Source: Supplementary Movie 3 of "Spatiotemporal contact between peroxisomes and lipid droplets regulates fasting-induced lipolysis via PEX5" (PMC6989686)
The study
The authors use C. elegans, cultured mouse adipocytes and mice to study how lipid droplets, the stores of fat in a cell, relate to peroxisomes, small organelles involved in lipid metabolism, and how fat breakdown is controlled when food is short.

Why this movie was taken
It is one of three movies of a live-imaging experiment: a merged view, a peroxisome-only view and this lipid-droplet-only view. The cells are differentiated 3T3-L1 adipocytes given forskolin, a drug that activates protein kinase A and is used here as a fasting-like signal. Green is BODIPY, a dye that marks lipid droplets. The peroxisome marker (mCherry-PTS1, red) is not shown in this file. Single panel, 33 frames. The legend gives 2 h of forskolin, but it is unclear whether this is the length of the film or the treatment time; the frame interval is not stated and no clock is printed. Live cells were kept at 37 °C on an OMX microscope. Scale bar 40 µm.

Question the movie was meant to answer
Where are the lipid droplets over time in forskolin-treated adipocytes, as the reference for comparing the positions of peroxisomes?

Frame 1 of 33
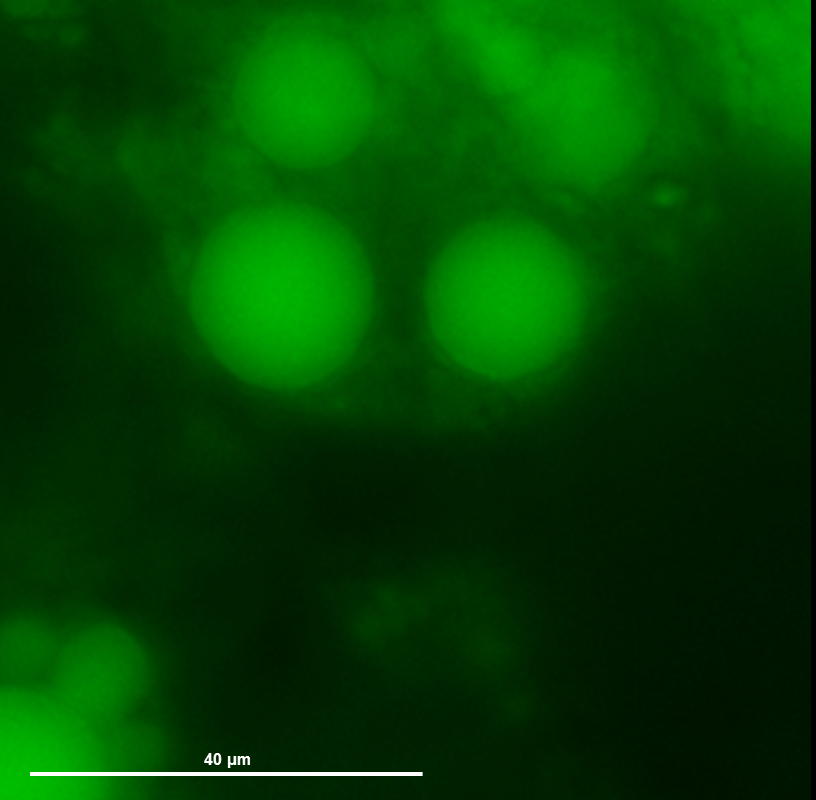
These differentiated 3T3-L1 adipocytes store fat as triglyceride in lipid droplets, each an oil core enclosed by a phospholipid monolayer coated with proteins such as perilipin. In fed fat cells, perilipin is known to hold lipolysis back. When forskolin raises cAMP, protein kinase A phosphorylates perilipin and hormone-sensitive lipase; perilipin lets go of CGI-58, the partner that activates ATGL (PMC4274058), and the lipases release fatty acids. The experiment asks where peroxisomes, which oxidise some of those fatty acids, sit relative to the droplets under this fasting-like signal; here only BODIPY, which partitions into the neutral lipid, is shown, so the droplets serve as the map.

The central cell holds a large store: three well-defined droplets roughly 14–19 µm across, arranged as a triangle. The companion peroxisome view outlines this cell around exactly these three. The blurrier fat beside them lies outside that outline, so it probably belongs to an adjoining cell without the peroxisome marker. Round outlines fit oil under surface tension, and cytoplasm separates the droplets. Weaker BODIPY signal around them probably comes from internal membranes, small droplets and out-of-focus fat, and it falls off at the cell's edge. Another neighbour carries a tight cluster of unequal droplets. One frame cannot show whether lipolysis is under way, and the time since forskolin was added is unknown.

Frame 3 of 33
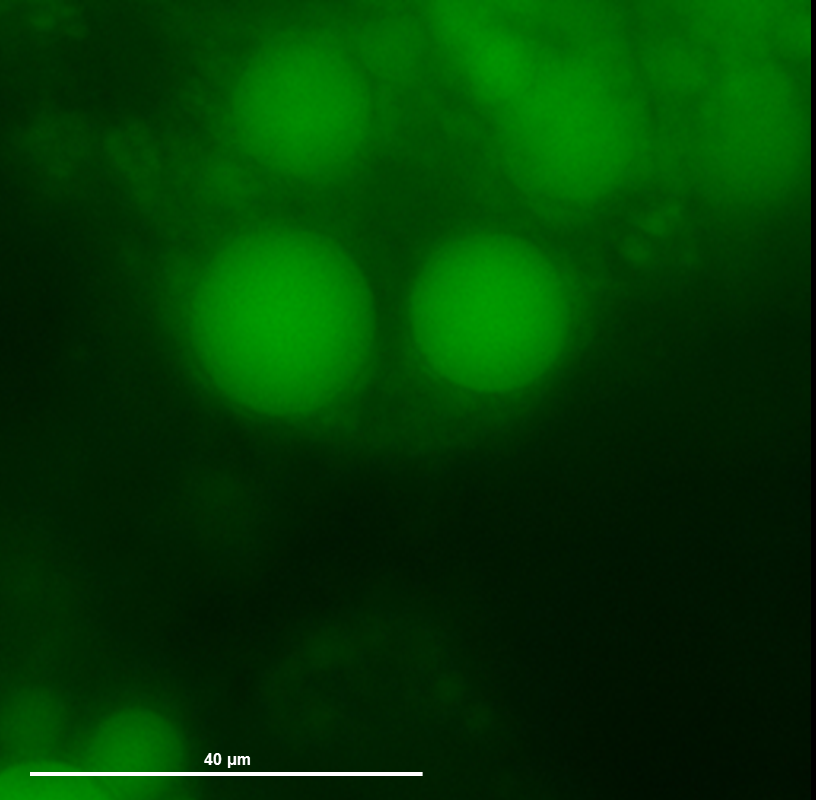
The adipocytes are shifting and rearranging, but their fat store isn't measurably shrinking. In the central cell, the two largest droplets keep diameters of about 19 and 16 µm while the cytoplasmic gap between them narrows from roughly 5 to 4 µm. Both move 2–2.5 µm toward the clustered neighbour's side, and the cell's lower margin moves with them. The third droplet moves only about 1 µm, so the space between it and the pair widens. The neighbour's cluster travels about 9 µm, away from the central cell, while a weakly stained cell nearby, with small droplets in an arc, moves sideways in the opposite direction. Such unequal shifts rule out simple stage drift alone; cell contraction or sliding in a loosely attached layer probably contributes, as might tilt or depth changes.

The approaching droplets remain separate, with no sign of fusion. A few small BODIPY-positive bodies become distinct under the adjoining cell's large droplet, outside the central cell, more likely by entering focus than by new lipid formation. The overall dimming with unchanged diameters suggests bleaching or defocus, so it isn't evidence of lipolysis.

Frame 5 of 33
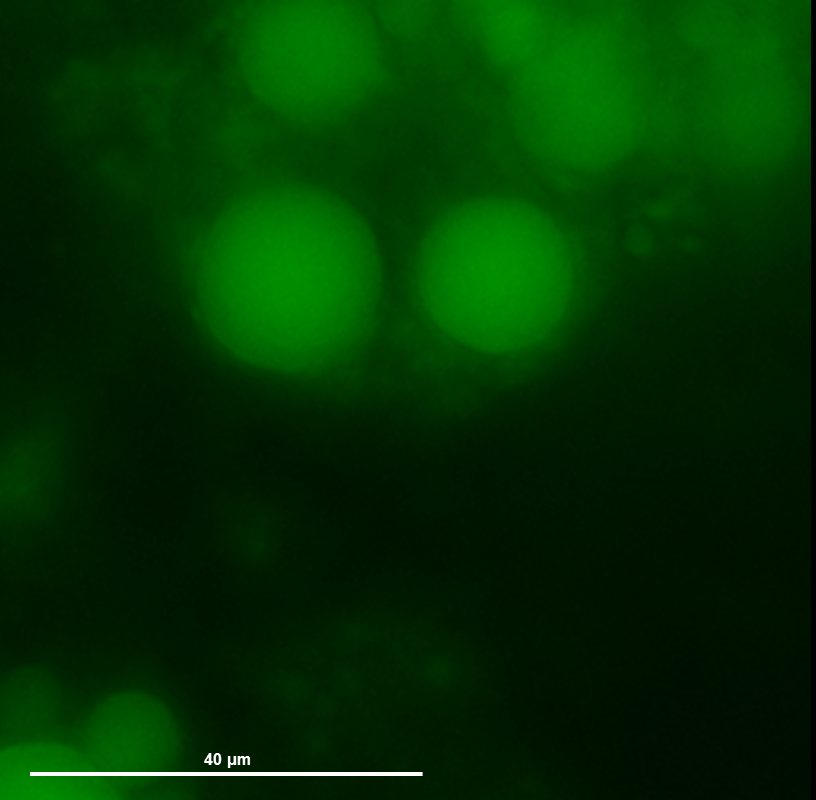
The central adipocyte now shifts away from the neighbour carrying the droplet cluster, reversing its earlier small move toward that side, with no measurable loss of its large fat stores. Its two main droplets stay near 19 and 16 µm across and move 4–4.5 µm together with the cell's lower margin. Most of that movement comes early in the interval, and then it slows. The cytoplasmic gap between the two droplets holds near 3.6 µm, so the earlier narrowing was not the start of fusion. The third droplet moves about 5 µm, slightly more than the pair, so the space between them still widens.

The neighbour's cluster reverses its earlier direction and follows by about 2 µm. In the adjoining cell, the large droplet moves about 3 µm and the small bodies beside it only about 1 µm. Some drift may be shared, but the unequal remainder fits cells deforming, tilting or relaxing after contraction. The small bodies persist, one now clearly rounded, which supports a focus change over new lipid formation. Constant size does not exclude lipolysis: fatty acid release from such large stores could be too small to see here.

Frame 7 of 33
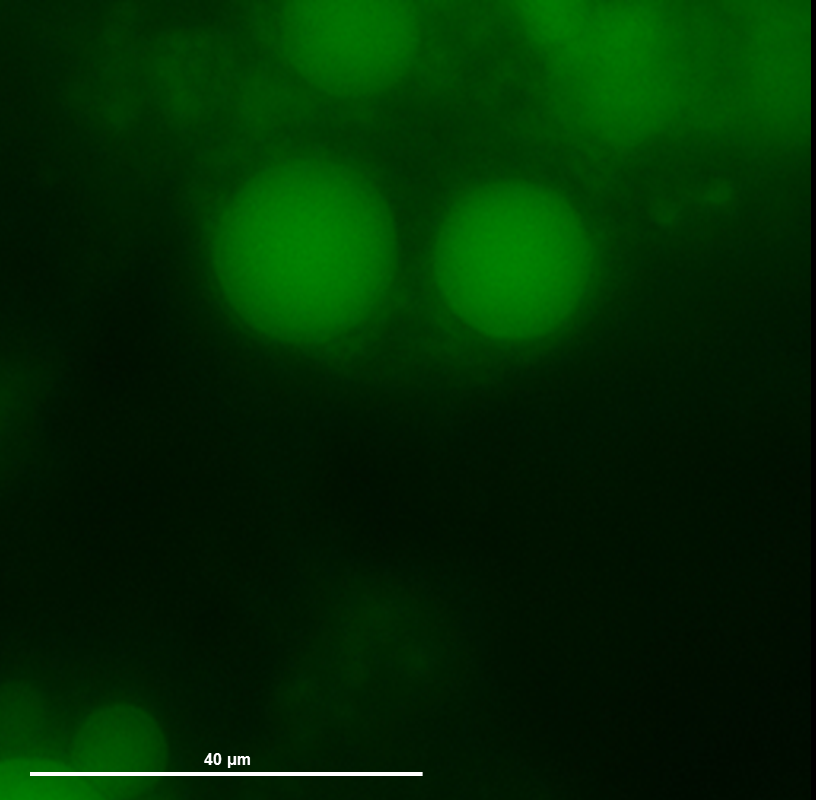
The central adipocyte moves farther from its clustered neighbour and appears to turn or shear, carrying its fat stores largely intact. The larger of the paired droplets moves about 3 µm and the smaller about 2.5 µm, tilting the line between them by roughly 3°. The third droplet moves about 5 µm, more sideways than the pair, but stays about as far from them, so the earlier widening has stopped. Most of the movement comes late in the interval. The adjoining cell's large droplet makes nearly the same sideways move as the third droplet, so the two cells probably shift together along their shared border, perhaps held by adhesion, instead of the central cell turning alone. The neighbour's cluster reverses again, retreating about 2 µm, so the space between the cells grows.

The main pair still measures about 19 and 16 µm, separated by nearly 4 µm of cytoplasm, with no fusion or measurable lipolysis. The adjoining cell's small bodies rearrange, and weak structures between the cells fade or shift the opposite way; depth changes probably contribute. Faint granularity beside the pair could be tiny droplets or stained membranes, so it isn't evidence of fat breakdown.

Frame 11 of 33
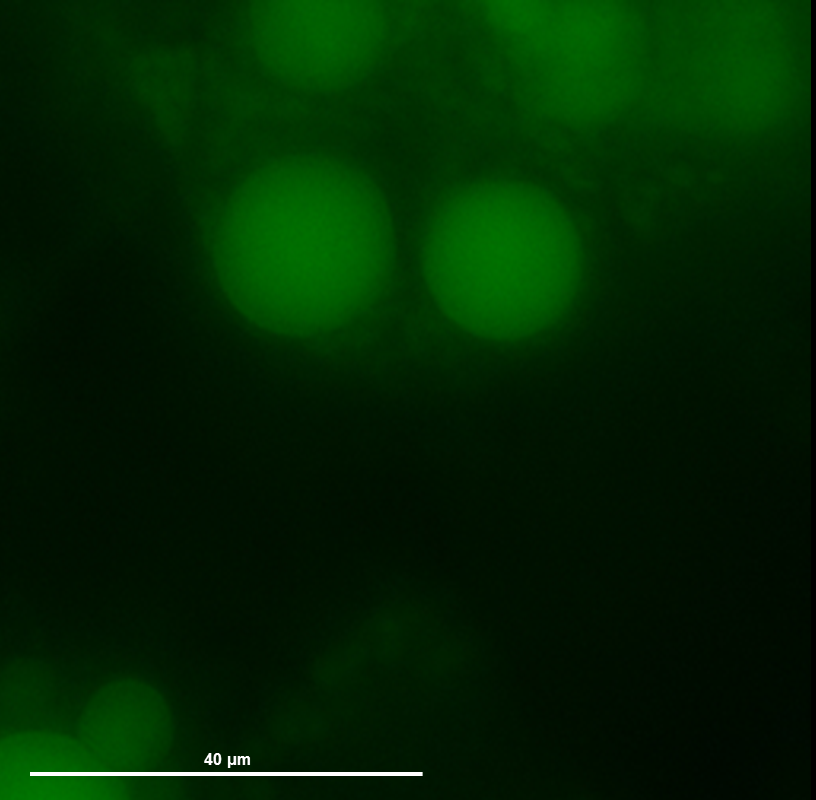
The adipocyte's third droplet slides sideways over the lower pair, whose larger member nearly holds its place. It travels about 3.5 µm, and the adjoining cell's large droplet moves roughly 4 µm with it, both most strongly at first. The shear therefore spans two touching cells. In the companion peroxisome view, the central cell's margin on the adjoining cell's side moves inward by about 2.5 µm while the opposite margin moves less than 1 µm, so the cell narrows slightly. Tension or pushing across the shared border is a likelier guess than movement confined to this cell's interior. The line between the paired droplets wobbles without a sustained turn, so whole-cell rotation is less convincing. The clustered neighbour reverses again, drawing about 2.5 µm nearer.

The paired droplets remain near 18–19 and 16 µm across, without measurable lipolysis. The cytoplasm between them thins gradually from nearly 4 to about 3 µm, yet neither fusion nor a visible neck appears. The larger droplet's facing side looks slightly flattened, possibly from crowding, although focus could alter its outline. The adjoining cell's small bodies blur and fade, which probably reflects depth change rather than consumption. General dimming is likewise more likely bleaching or defocus than fat loss.

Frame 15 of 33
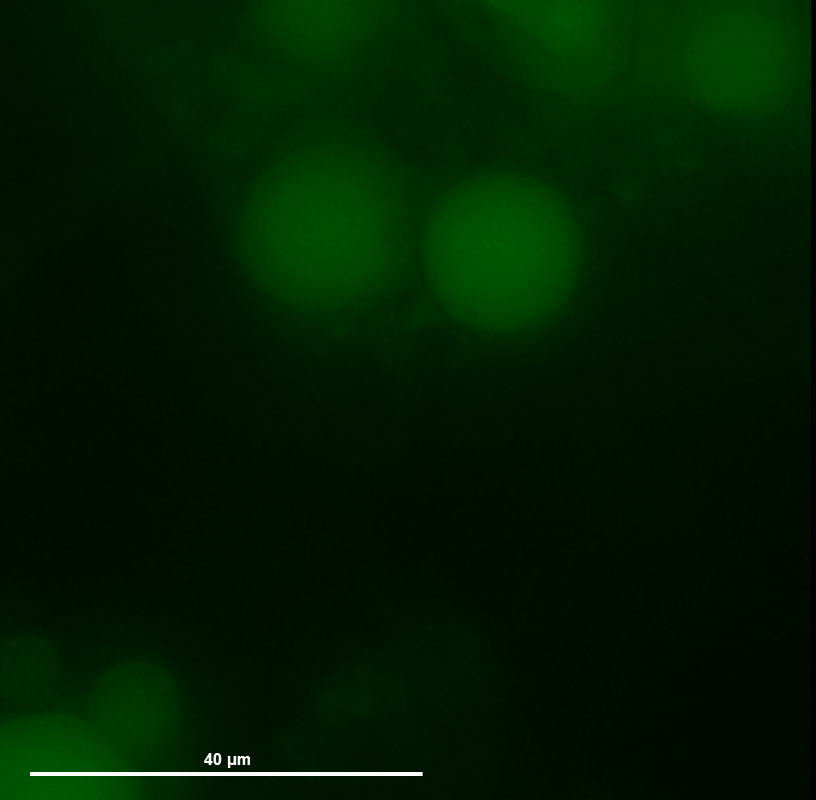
The adipocyte's large droplets leave their shared focal plane, so the cell is probably tilting or deforming in depth. The smaller of the paired droplets stays crisp at about 16 µm and ends within 1 µm of its start, while its larger partner shifts about 2.5 µm, toward the smaller one and the third droplet, as its rim blurs. The third droplet softens too. In the adjoining cell, a previously hazy droplet, about 11 µm wide, sharpens. Uniform bleaching would not blur some droplets and sharpen another. A tilt shared by both cells would fit, and so would focus drift across droplets at different depths, but drift in focus doesn't explain the unequal sideways movement.

The pair's centres close from about 20.5 to 18.5 µm, mostly in the first half, then the approach slows. They still don't merge, and because they may now overlap partly in depth, the narrow gap cannot establish contact. The larger droplet's fading and uncertain edge likewise aren't evidence of lipolysis. The clustered neighbour moves about 2 µm toward this cell, continuing its approach.

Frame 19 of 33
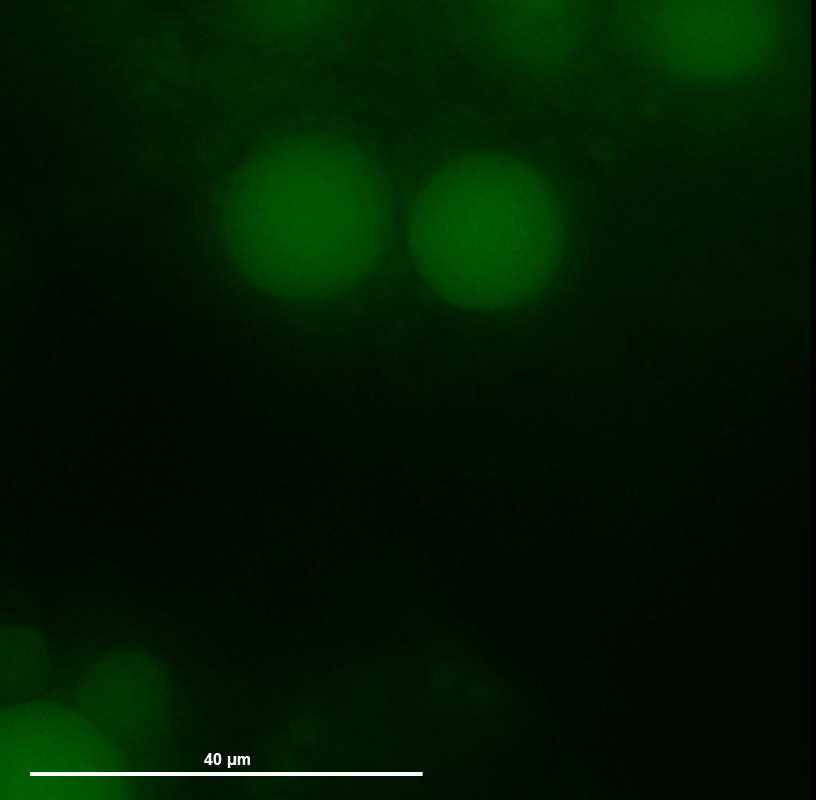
The larger of the paired droplets comes back towards the smaller one's focal plane, so its earlier fading was reversible and was not fat loss. At first the centres close from about 18.5 to 17 µm while the larger droplet is at its blurriest. As its rim sharpens they separate again to about 18.5 µm, with a strip of cytoplasm clearly between them; in the companion peroxisome view a thin line of signal fills that strip. Fusion of two oil cores would not undo itself like this, so the close approach was probably partial overlap in depth within a tilting or deforming adipocyte. BODIPY also brightens a little in both droplets late in the interval. Bleaching cannot reverse, so some of the earlier dimming was probably focus or depth.

The sharpened larger droplet measures nearer 17 µm than the earlier 18–19 µm. Its rim is still soft, and its partner stays at 16 µm, so a different plane through the sphere is a likelier reason than lipolysis, though slight shrinkage can't be excluded.

All the cells now shift the same way: the neighbour's cluster by about 1.6 µm, the pair by 2–2.5 µm, the third droplet by about 3 µm and the adjoining cell's droplet by about 3.5 µm. Drift could explain the shared part; the remainder suggests continuing shear. The neighbour's approach has largely stopped.

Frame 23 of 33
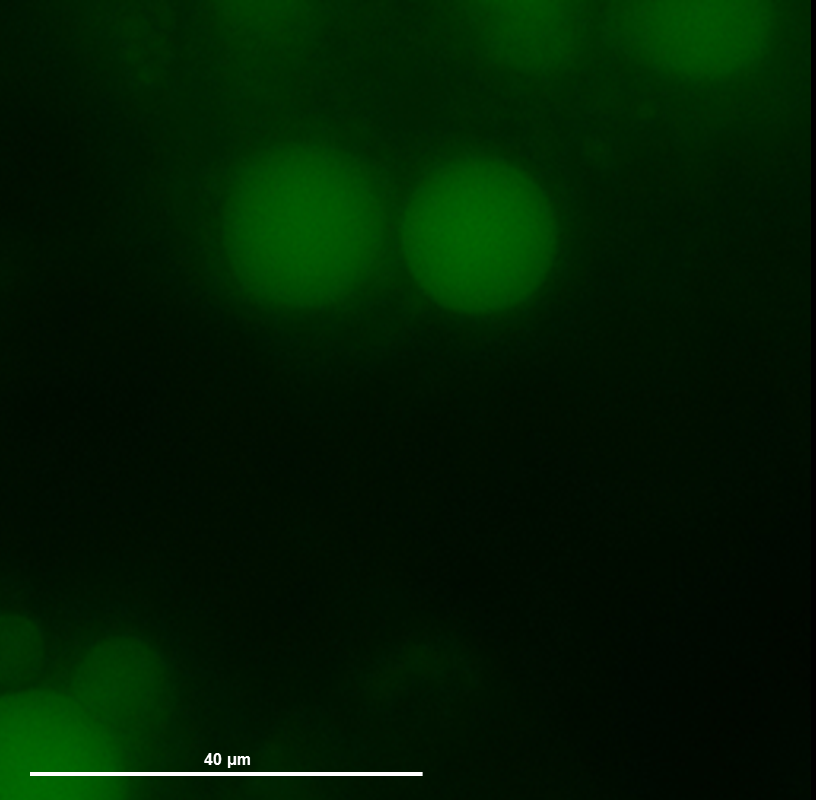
The larger paired droplet drops partly out of focus again, which fits an adipocyte rocking in depth rather than settling after its earlier tilt. Its rim ends softer while its partner's stays crisp, and the line joining them swings a few degrees one way, then back late in the interval as the larger droplet moves about 1.5 µm. Each droplet ends only about 1 µm from its start. Their centres close slightly, from 18.4 to about 18 µm, but cytoplasm still separates them and neither fuses.

The larger droplet measures about 16.5–17 µm and the smaller just under 16 µm; the larger one's edge is too soft to read a small decrease as lipolysis. BODIPY keeps brightening slightly in the smaller droplet and in the neighbour's cluster, which neither bleaching nor fat loss explains, so depth or imaging conditions are changing too. The neighbour's cluster resumes its approach by about 1.5 µm, while the pair moves slightly toward it, so shared drift cannot explain everything; cell deformation probably contributes. Small rounded BODIPY-positive bodies lie beyond the larger droplet, outside the companion view's outline of this cell, so they probably belong to another neighbour. They stay visible as weak structures between the cells blur, consistent with focus differences; new lipid formation is not shown.

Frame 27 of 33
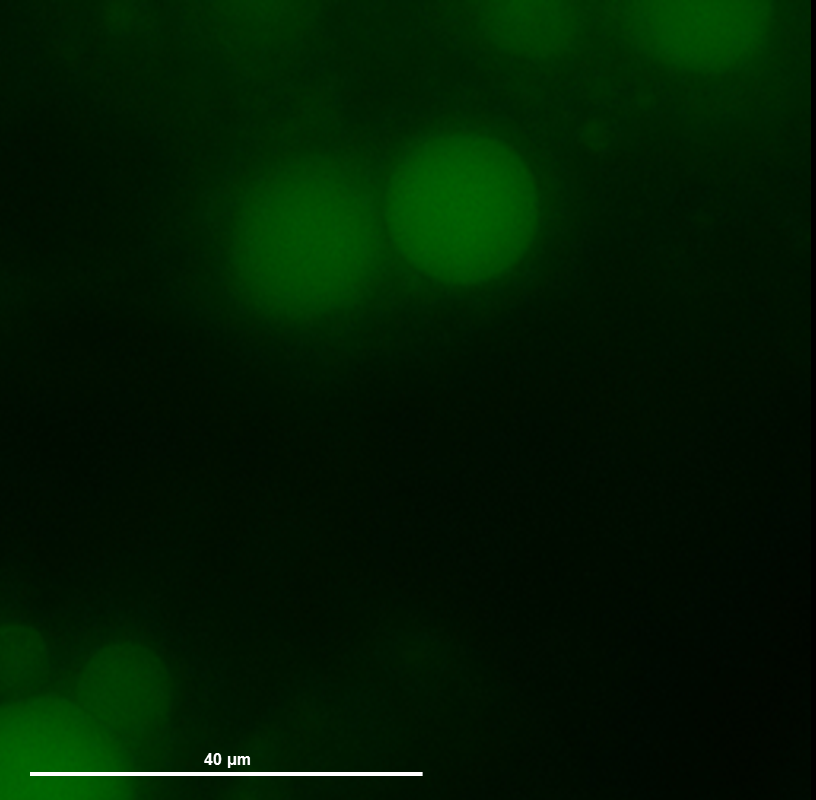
The adipocyte's paired droplets now pivot around each other, a sustained turn unlike the earlier wobbles. The smaller moves about 3 µm toward the adjoining cell's side while the larger shifts nearly 2 µm the other way, swinging the line between them by about 15°. Their centres first close from about 18 to 16.5 µm, then hold that spacing as the turn continues. Opposite motions rule out stage drift alone. In the companion peroxisome view the cell's side margins stay within about 0.5 µm and its lower edge moves only about 1 µm, so the cell's contents turn largely inside a steady outline, perhaps driven by the cytoskeleton.

The smaller droplet stays crisp near 15.5 µm while the larger keeps blurring. If the larger droplet is still 18–19 µm wide, two intact spheres this close must lie at different depths, so its dimming again points to tilt and gives no evidence of lipolysis. They show no fusion. In the adjoining cell, the large droplet and a small body near it move about 1.5–2 µm in roughly the smaller droplet's direction, while the neighbour's cluster retreats less than 1 µm.

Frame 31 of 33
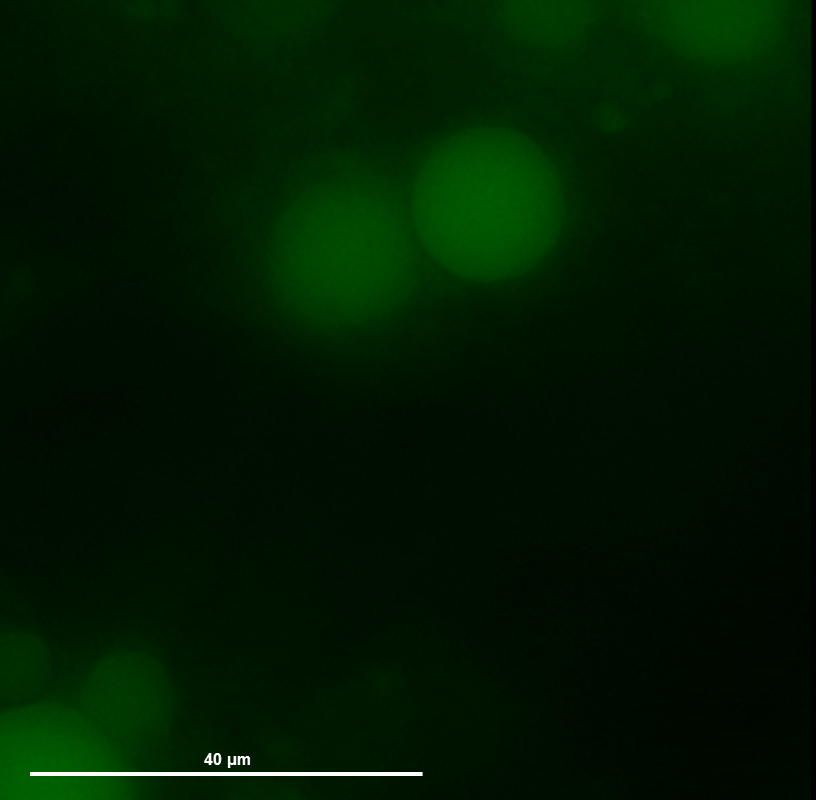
The adipocyte shifts sideways, carrying its droplets somewhat farther from the clustered neighbour, while the pair continues turning in the same sense, more slowly. The larger moves about 4 µm and the smaller about 2.5 µm, now roughly together, and the line between them swings about another 7°, mostly in the first half. In the companion peroxisome view the margin beside the larger droplet moves in by 3.5–4 µm but the opposite margin moves out only about 1.5 µm, so the cell narrows by about 2 µm as it moves. The adjoining cell's droplet and small bodies shift about 2 µm the same way, and the neighbour's cluster under 1 µm. This fits local contraction or pulling, probably through cytoskeletal tension or changing adhesion; drift could supply only part of it.

The pair's centres close to about 16 µm or slightly less without fusing. If the larger is still an 18–19 µm sphere, the two must be at least about 6 µm apart in depth, so a peroxisome appearing between them need not touch either. The larger's rim stays blurred, and the smaller stays near 15.5 µm: lipolysis remains unmeasurable here.

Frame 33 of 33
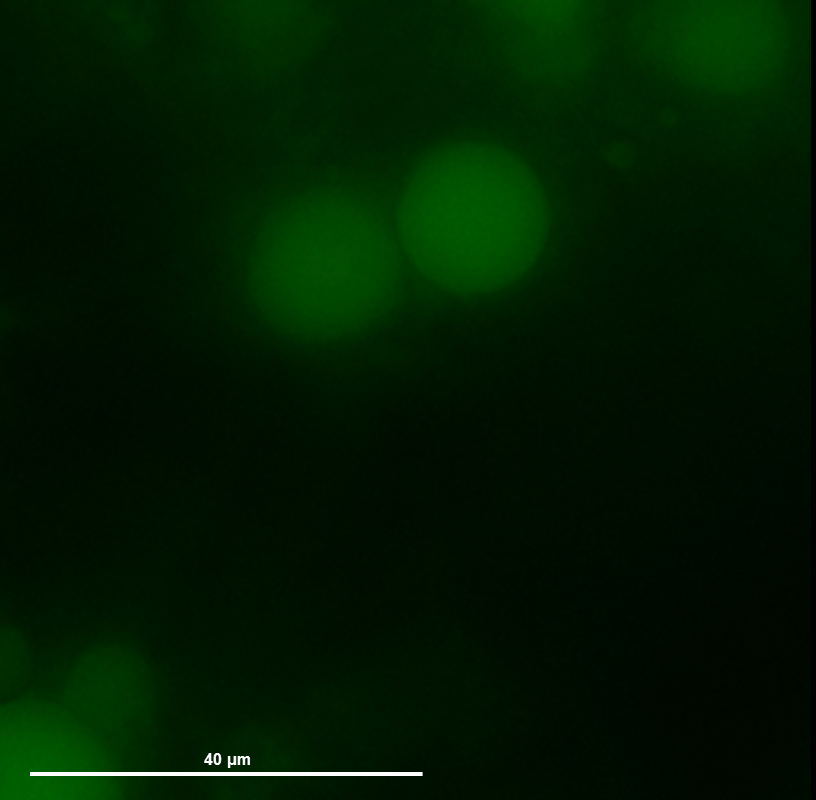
The adipocyte's paired droplets swing back toward the clustered neighbour, reversing the earlier retreat. They move about 2 µm, mostly late. The adjoining cell's large droplet and small bodies move about 3–4 µm, narrowing the space between them and the pair. In the companion peroxisome view the central cell's two side margins move apart by about 2.5–3 µm, so the cell widens again after its narrowing, which suggests relaxation or recoil. The neighbour's cluster shifts nearly 2 µm sideways, so drift may contribute. The pair's sustained turn ends: the line between them swings about 4–5° and returns, as the larger droplet partly refocuses.

Its rim still encloses only about 15 µm, against 19 µm at first, while its partner measures about 15.4 µm against just over 16 µm. A true change of that size in the larger would be nearly half its volume, but its outline grows as it refocuses, so an off-centre focal plane is likelier. The film therefore shows large, mobile stores with no demonstrated fusion, and lipolysis neither demonstrated nor excluded. Peroxisome positions must be compared with droplets at the same moment and depth, and only with those inside the labelled cell.

